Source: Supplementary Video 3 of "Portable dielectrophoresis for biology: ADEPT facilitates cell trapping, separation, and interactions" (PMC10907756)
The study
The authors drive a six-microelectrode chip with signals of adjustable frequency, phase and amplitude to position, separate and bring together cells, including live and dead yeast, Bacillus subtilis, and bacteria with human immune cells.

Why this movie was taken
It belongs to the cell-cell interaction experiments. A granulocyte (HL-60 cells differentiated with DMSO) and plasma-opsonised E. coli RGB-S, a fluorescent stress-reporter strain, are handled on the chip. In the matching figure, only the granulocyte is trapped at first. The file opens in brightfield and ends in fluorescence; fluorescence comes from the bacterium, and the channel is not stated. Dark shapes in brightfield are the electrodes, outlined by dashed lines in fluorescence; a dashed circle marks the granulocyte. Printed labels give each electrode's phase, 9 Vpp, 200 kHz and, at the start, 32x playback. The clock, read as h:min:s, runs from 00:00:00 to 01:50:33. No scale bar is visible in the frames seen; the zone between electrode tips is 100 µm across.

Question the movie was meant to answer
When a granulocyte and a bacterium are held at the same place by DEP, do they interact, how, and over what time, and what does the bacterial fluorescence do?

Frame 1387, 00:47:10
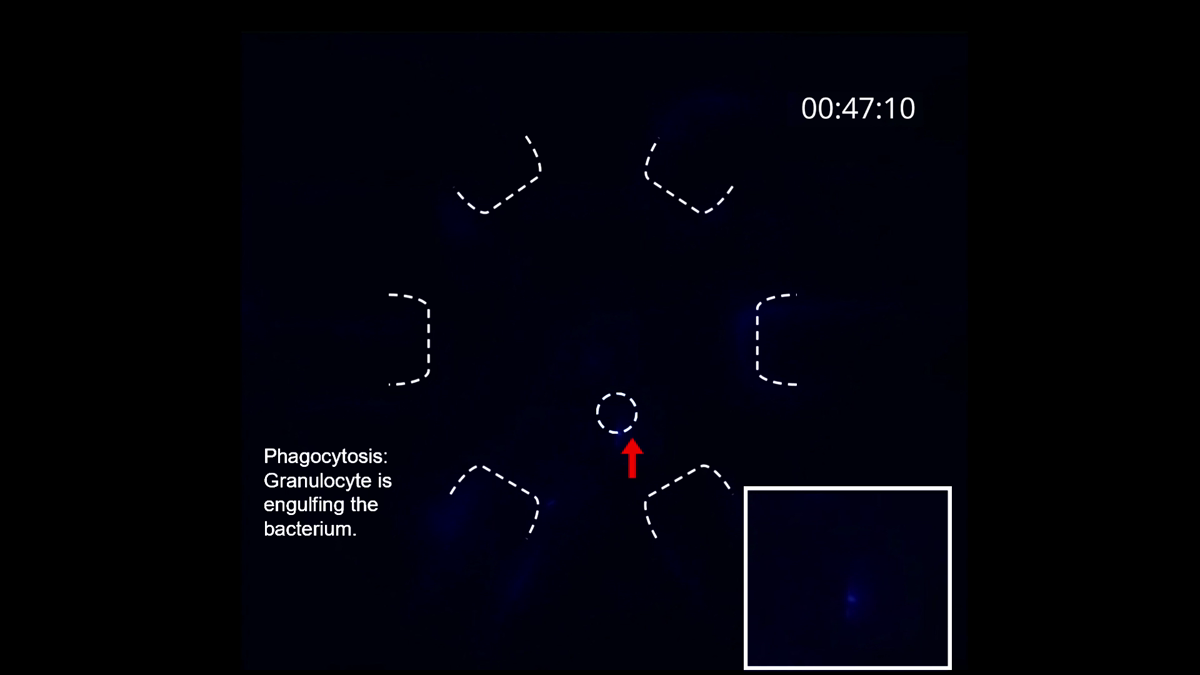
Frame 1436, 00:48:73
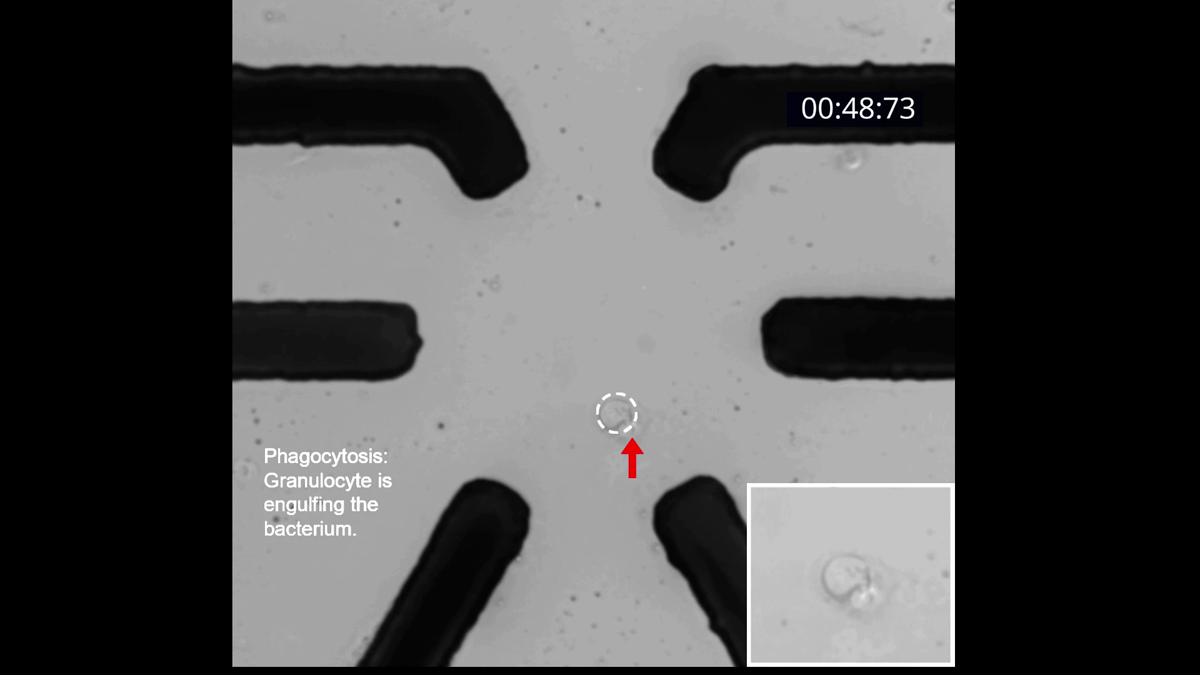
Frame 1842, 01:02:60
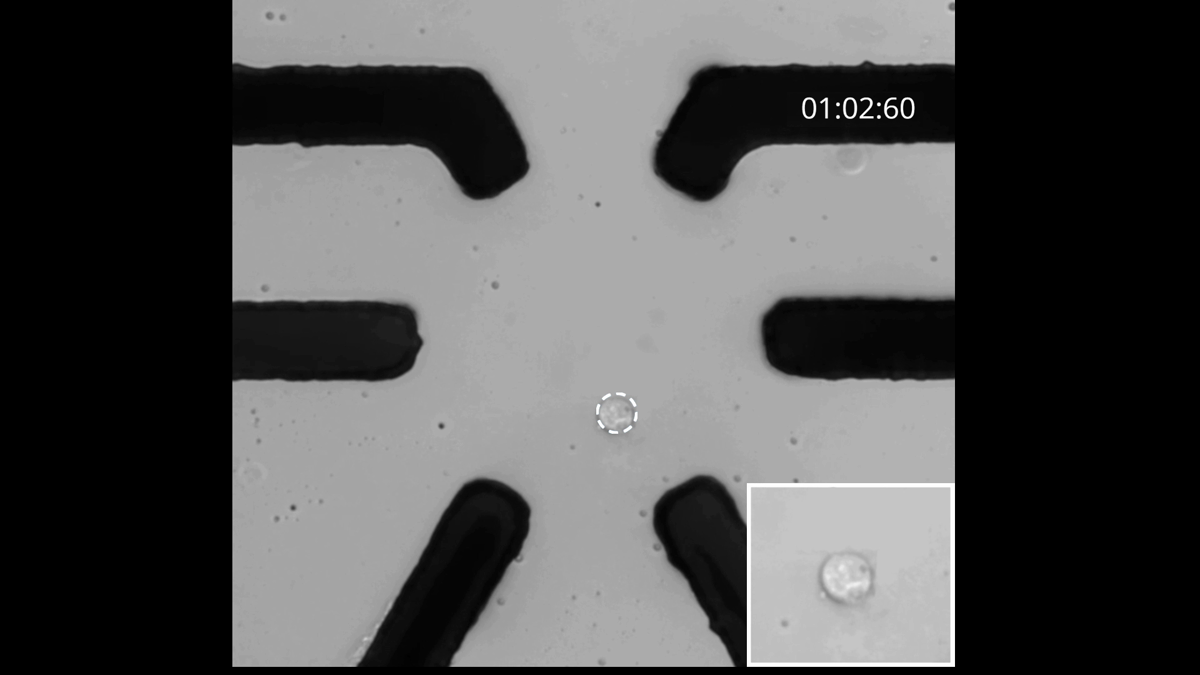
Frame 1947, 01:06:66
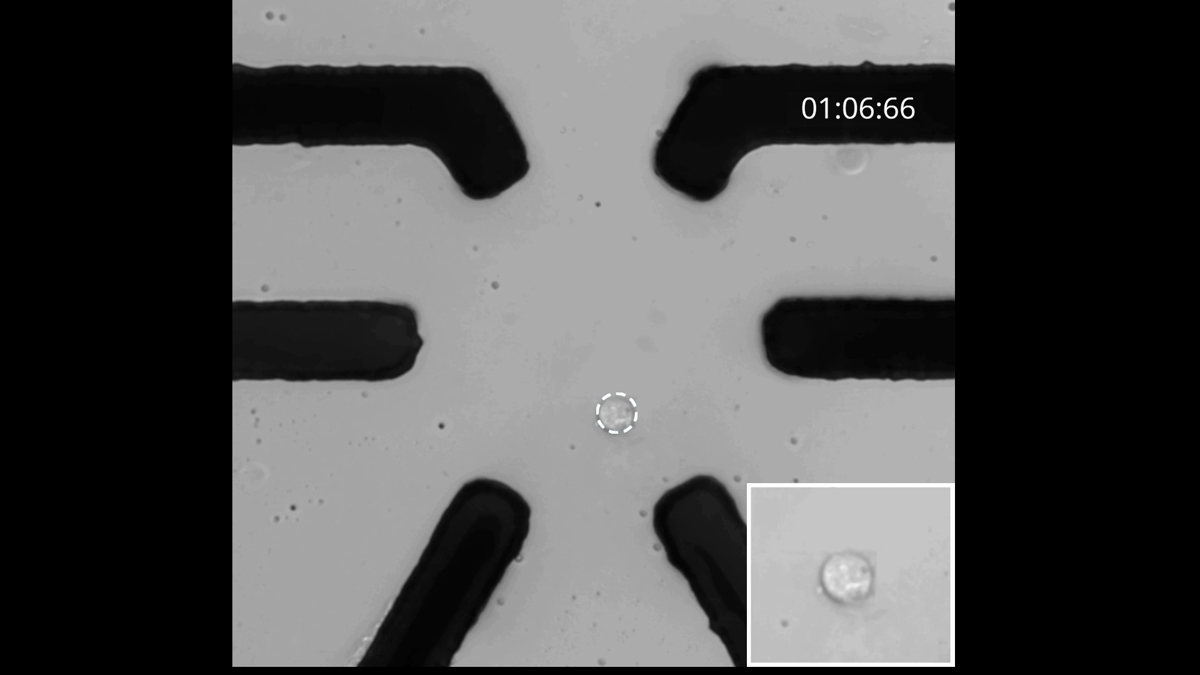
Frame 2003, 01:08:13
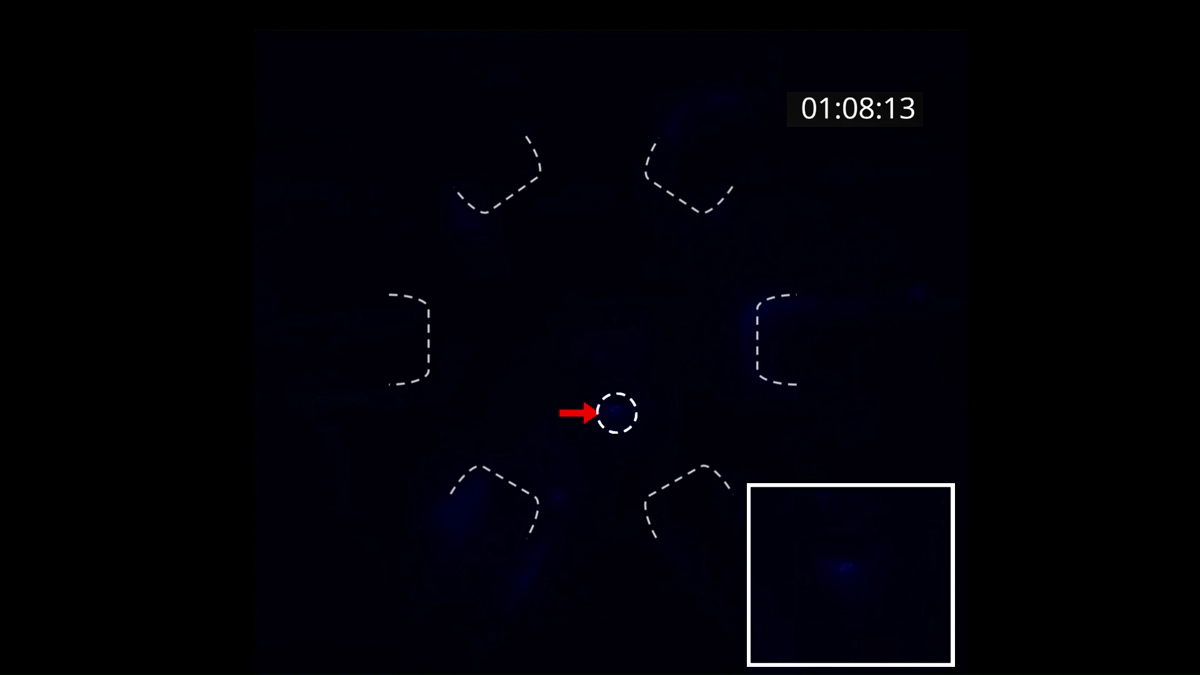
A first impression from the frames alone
The rounded granulocyte after the notch matches the supposedly lone granulocyte of the opening. Seen, from the notes: the bright streak, dark spot and rim granule at 01:06:66 lie as at 00:00:00, while later brightfield views match progressively less. Inference: this clip was probably recorded just before the opening. If so, the granulocyte shown as lone prey-seeker had already been through a notch-and-rounding event and may have taken something up before the reported encounter. The captioned engulfment sequence would then need reordering.

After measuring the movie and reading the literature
Engulfment clip probably precedes the movie's "first" frame
In the one cell filmed, the cell interior at the end of the clip captioned as engulfment matches the movie's opening far better than the footage shown just before that clip, so the clip was probably recorded first; its apparent engulfment also coincides with a shift of microscope focus.

The movie tells a simple story: a granulocyte sits alone, a bacterium joins it, the cell develops a notch captioned as engulfment, it rounds up, and fluorescence fades. The first reader noticed that the rounded cell after the notch looks like the cell at time zero. For this one cell in one movie, that is right. The decisive test of order, file time stamps, cannot be run.

Granules and bright streaks inside the granulocyte rearrange slowly, so the interior serves as a clock. After correcting for zoom, the last frames of the notch clip match the opening at 0.94-0.96 and fall to 0.57 at the end of the second clip, the footage shown just before the notch. The overlay-free insets give 0.94 against 0.64-0.47. A true join gives 0.98, and a turned cell at most 0.75. Of the six possible orders of the three brightfield clips, notch, opening, second is shortest in five of five masks, with about half the path of the captioned order.

Focus was the obvious objection. The notch clip starts in another focal plane and relaxes into the common one. But the second clip lies in that same plane and still matches poorly, so focus cannot explain the resemblance. Other would-be clocks did not help: a loose second cell only follows focus, and background dust barely changes.

The same focus shift weakens the rest of the reading. The notch is steady while focus is steady and fades as focus moves, so rounding is at least partly optical. Nothing in that clip identifies the body beside the cell as a bacterium, and the fluorescence clips cannot be tied in time to it. Prior uptake is untested. One supplement page makes it plausible: the preparation drawing appears to incubate neutrophils with opsonised bacteria for an hour before they reach the chip.

The paper does not discuss clip order. Its Fig. 5 stamps the notch 00:41, when the movie shows a round cell, and its 37 and 9 minutes do not fit its own panel stamps.

So the observation is confirmed, the reordering is likely (about 0.85), and prior uptake remains open. The notch clip should not be read as engulfment after the captioned capture. This concerns how a movie was assembled rather than new biology. It matters because the engulfment timing leans on that sequence; the fluorescence decay, a separate clip, is not itself contradicted.

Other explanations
1. Captioned order is right and the interior returned by chance or slow rotation, about 0.10. For: organelles move, cells under DEP can turn, unknown time is hidden at 1268-1435. Against: rotation null never exceeds 0.75 v 0.94-0.96; upper, lower, left and right halves all agree.
2. The match only reflects a shared focal plane, about 0.03. For: notch-clip focus settles onto that plane. Against: the second clip is in the same plane (0.933-0.937 v 0.937 for frame 1), yet its interior matches only 0.47-0.64.
3. Notch-clip tail and opening are the same footage used twice, about 0.02. For: small fingerprint peak (0.172, n = 13). Against: self-match in one clip is 0.97-0.99, here 0.956 after rescaling. Undecided; it too would break the captioned order.
On the notch: (a) focal effect on a cell with a body beside it, about 0.6 (steady while focus is steady, fading as it shifts); (b) real closure of a cup or bleb coinciding with refocusing, about 0.4. No focus series exists to separate them.

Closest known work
PMC10907756 (opened, source, the nearest paper): same cell and clips; gives the opposite order without discussing it. Left as new: the measured clip order and the coincidence of notch closure with refocusing.
PMC10442448 (opened, RGB-S reporter): describes the three-colour stress plasmid; the passages returned contain nothing on granulocytes or phagocytosis.
PMC11873959 (not opened; abstract): infers time differences from pairs of images; method kin only.
PMC10951929 (not opened): orders cell images on a life-cycle manifold; method kin only.
PMC9186335 (not opened): HL-60 neutrophils phagocytose E. coli, so uptake itself is ordinary.
No correction to the movie was found in one search.

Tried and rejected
Loose second cell as independent clock: follows focus, not order. Raw correlation across the captioned join: focus differs, and blurring in-focus frames does not repair it. Shared footage by fingerprint: inconclusive. Background dust for ordering: differences of a few thousandths, mostly compression; one changing spot at (244,581) agrees with notch-first but was picked because it changes. Dating fluorescence clips: spot at the rim in b', below the cell in c', inside in d', but nothing ties them to brightfield time. Several a check regions were contaminated by captions, labels or crop edges and ignored. Frame 1249 in the a check matrix is spoiled by the drawn circle. Checks (no output) and 29 (missing file) failed and were rerun as 28 and 33.

